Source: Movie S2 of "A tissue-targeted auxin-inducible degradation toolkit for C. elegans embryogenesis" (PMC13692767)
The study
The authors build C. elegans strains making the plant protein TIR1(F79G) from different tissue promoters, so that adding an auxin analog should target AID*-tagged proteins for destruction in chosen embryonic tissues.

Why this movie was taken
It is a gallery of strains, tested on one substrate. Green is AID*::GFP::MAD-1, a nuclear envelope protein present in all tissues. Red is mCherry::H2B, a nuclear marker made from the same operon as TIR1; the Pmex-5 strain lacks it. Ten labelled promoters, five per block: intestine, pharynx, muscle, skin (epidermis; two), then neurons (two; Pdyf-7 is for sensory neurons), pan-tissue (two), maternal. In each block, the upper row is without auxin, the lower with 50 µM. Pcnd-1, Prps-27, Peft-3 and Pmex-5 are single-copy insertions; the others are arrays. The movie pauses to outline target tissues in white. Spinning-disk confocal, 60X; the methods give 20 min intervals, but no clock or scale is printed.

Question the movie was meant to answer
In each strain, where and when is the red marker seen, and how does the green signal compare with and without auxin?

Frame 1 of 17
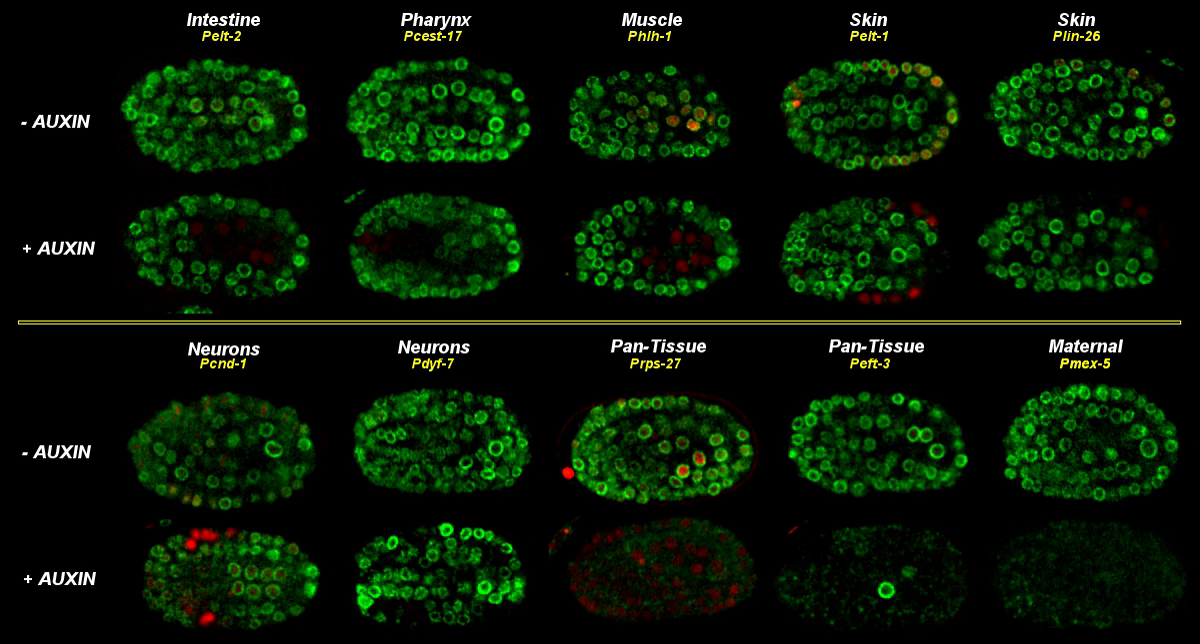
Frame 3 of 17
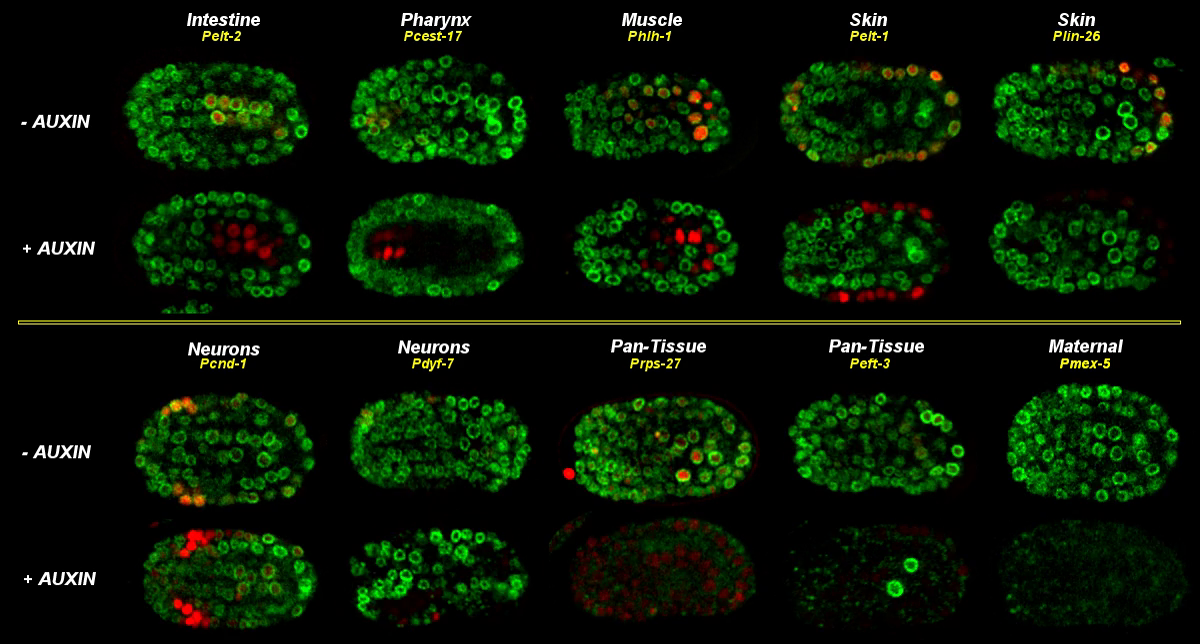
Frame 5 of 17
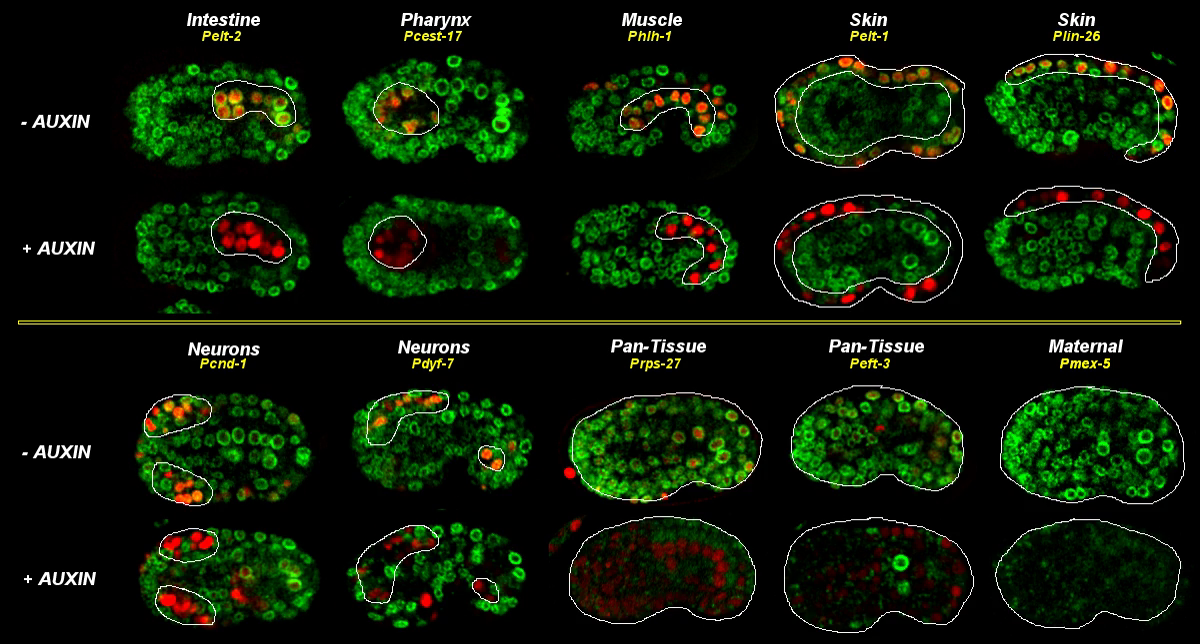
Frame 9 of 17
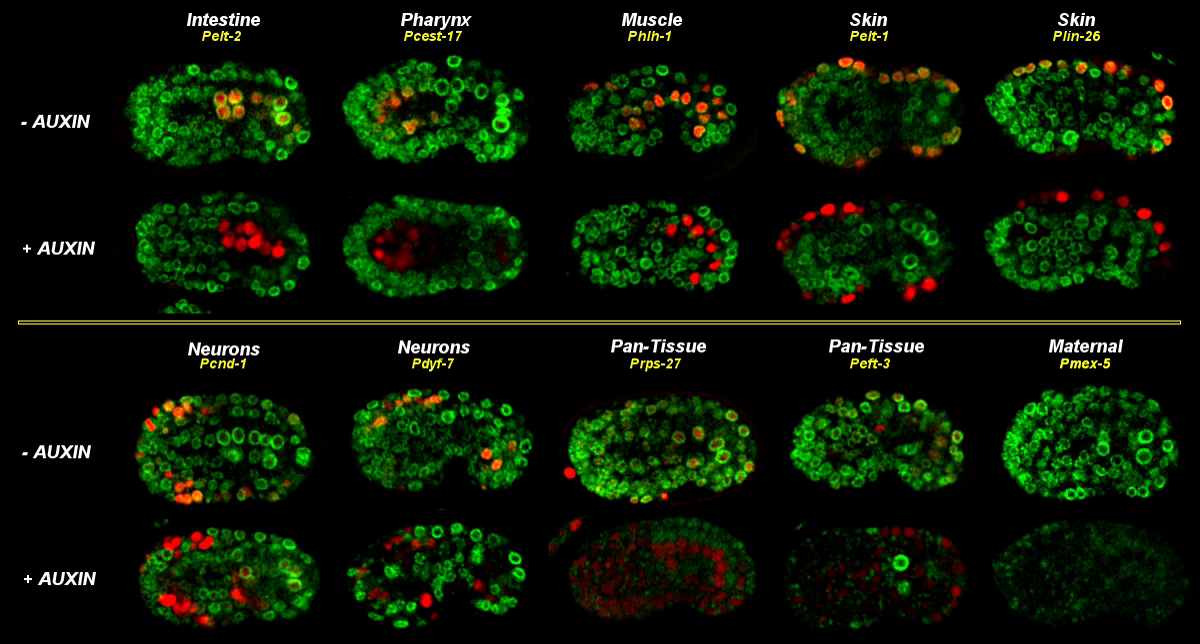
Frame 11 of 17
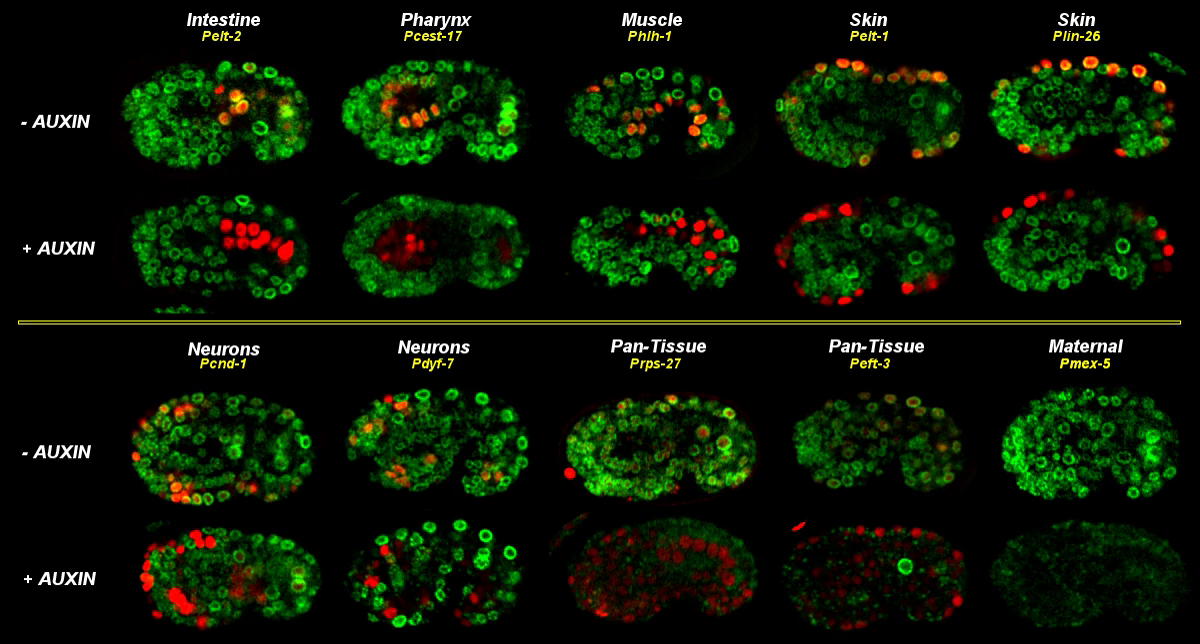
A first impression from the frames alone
A paired cell type escapes 'pan-tissue' Peft-3 depletion because it makes no detectable TIR1 reporter. Seen: in an otherwise almost ringless embryo, one nucleus keeps a sharp, bright MAD-1 ring and a second beside it comes in and out of focus (both in 1-5 and 16, one in 11-15, none visible in 17). Neither shows H2B. Untreated Peft-3 has large ringed nuclei without H2B (one at 13, a pair at 17), so the escape matches absent expression rather than failed auxin uptake. Known: the germline precursors Z2/Z3 sit as a pair beside the gut and often silence transgenes. Inference: the pair is Z2/Z3, which would make Peft-3 pan-somatic in embryos. The strain would then work as a soma-only depletion tool. Identity is not shown by a marker.

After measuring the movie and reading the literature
Germline nuclei escape protein removal, as authors report
In one worm embryo meant to lose a tagged nuclear protein everywhere, two large cells keep it and lack the marker for the destruction machinery; the paper already shows this, apparently with the same embryo, and calls the spared cells the germline.

No germline marker, no measure of TIR1 itself and no count across embryos was possible here, so identity and cause rest on the source paper.

In the one treated Peft-3 embryo, nearly all MAD-1 rings are gone, yet two large nuclei in the posterior half keep theirs. At least one is bright in 11 of 12 distinct time points and both are visible in 6 of 12; neither is in the plane in frame 17. The sharpest ring is not one cell throughout: focus passes from the lower to the upper nucleus around frames 4-5. Core red in them is 2.5-4.3 at every sighting, whereas from frame 4 on 24-45 somatic nuclei are red, with a median rising from 23.5 to 187. Earlier than that red is too sparse to tell. The same ring count finds 0 in all 12 time points of treated Prps-27 and of treated Pmex-5, and 1-12 in the untreated panels, so the measure works. Some red somatic nuclei have green overlying them late, so somatic loss is not perfectly even. In the untreated embryo, frame 13 has a red-free ring; at frame 17 only one of the two nuclei is clearly red-free.

The reader's interpretation is right but already printed. The authors made two Peft-3 insertions: the Chr. II copy works in germline and soma, the Chr. I copy only in the soma, 'likely due to germline silencing'. Fig. S3A lists the latter as 'Pan-soma (no germline)' and recommends it; Fig. S3B arrows the retained ring, and the legend names the germline. By eye, that figure uses the movie's own embryos: frame 14 with auxin and frame 13 without match down to a red streak outside the eggshell. The proposal of a soma-only tool is therefore the authors' own.

Zhang and colleagues (2015) had already found Peft-3::TIR1 in somatic tissue but not the germline, with residual target in embryonic cells that had little or no TIR1; later toolkits call such strains pan-somatic.

Untested: that the cells are Z2 and Z3, and that transgene silencing, rather than low promoter activity in quiescent germ cells, is the cause. The other three movies hold no Peft-3 strain. Fig. 3F, which shows the Chr. II strain, could be read only through its legend. What is left is a loose label: the panel is called 'Pan-Tissue' but appears to be the pan-soma strain.

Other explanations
(1) Auxin failed to enter or degradation failed in general: against, only 0-2 bright rings remain versus 1-9 in the untreated embryo; about 1%. Failure confined to these two cells despite TIR1 is argued against by their missing red, but TIR1 itself was not measured.
(2) Late-expressing somatic cells: against, red-free to frame 16 and labelled germline in Fig. S3B; no marker; about 3%.
(3) Focus, bleed-through or splice artefact: against, 11 of 12 time points and 0 of 24 in the two other treated strains by the same measure; under 1%.
(4) The panel is the Chr. II pan-tissue strain with incomplete germline loss, contradicting Fig. 3F: for, the 'Pan-Tissue' label; against, the by-eye match to Fig. S3B; Fig. 3F image could not be opened; about 5%.

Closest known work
PMC13692767 (opened, the source): same observation and interpretation, apparently the same embryos; nothing biological is left as new. PMC4689222, Zhang 2015 (passages opened): Peft-3::TIR1::mRuby in most or all somatic tissues 'but not in the germline, as expected', and residual target in treated embryos sits in cells with little or no TIR1; differs in substrate and 3'UTR, and the passages read do not name the spared embryonic cells. PMC8045686, Ashley 2021 (passages opened): calls a Chr. I eft-3p::TIR1 pan-somatic. PMC8335552 (passages opened): pan-somatic eft-3p::TIR1 at the Chr. II site.

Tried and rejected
Pause frames 6-10 as extra time points: rejected, they repeat frame 5. My first draft said one nucleus stays bright throughout: corrected, focus passes from the lower to the upper nucleus at frames 4-5. A first crop cut the embryo top and printed shifted coordinates for comparison panels; repeated in a check. Search for spared rings in Prps-27 and Pmex-5 +auxin: 0 of 24 time points. Opening Fig. 3: refused.

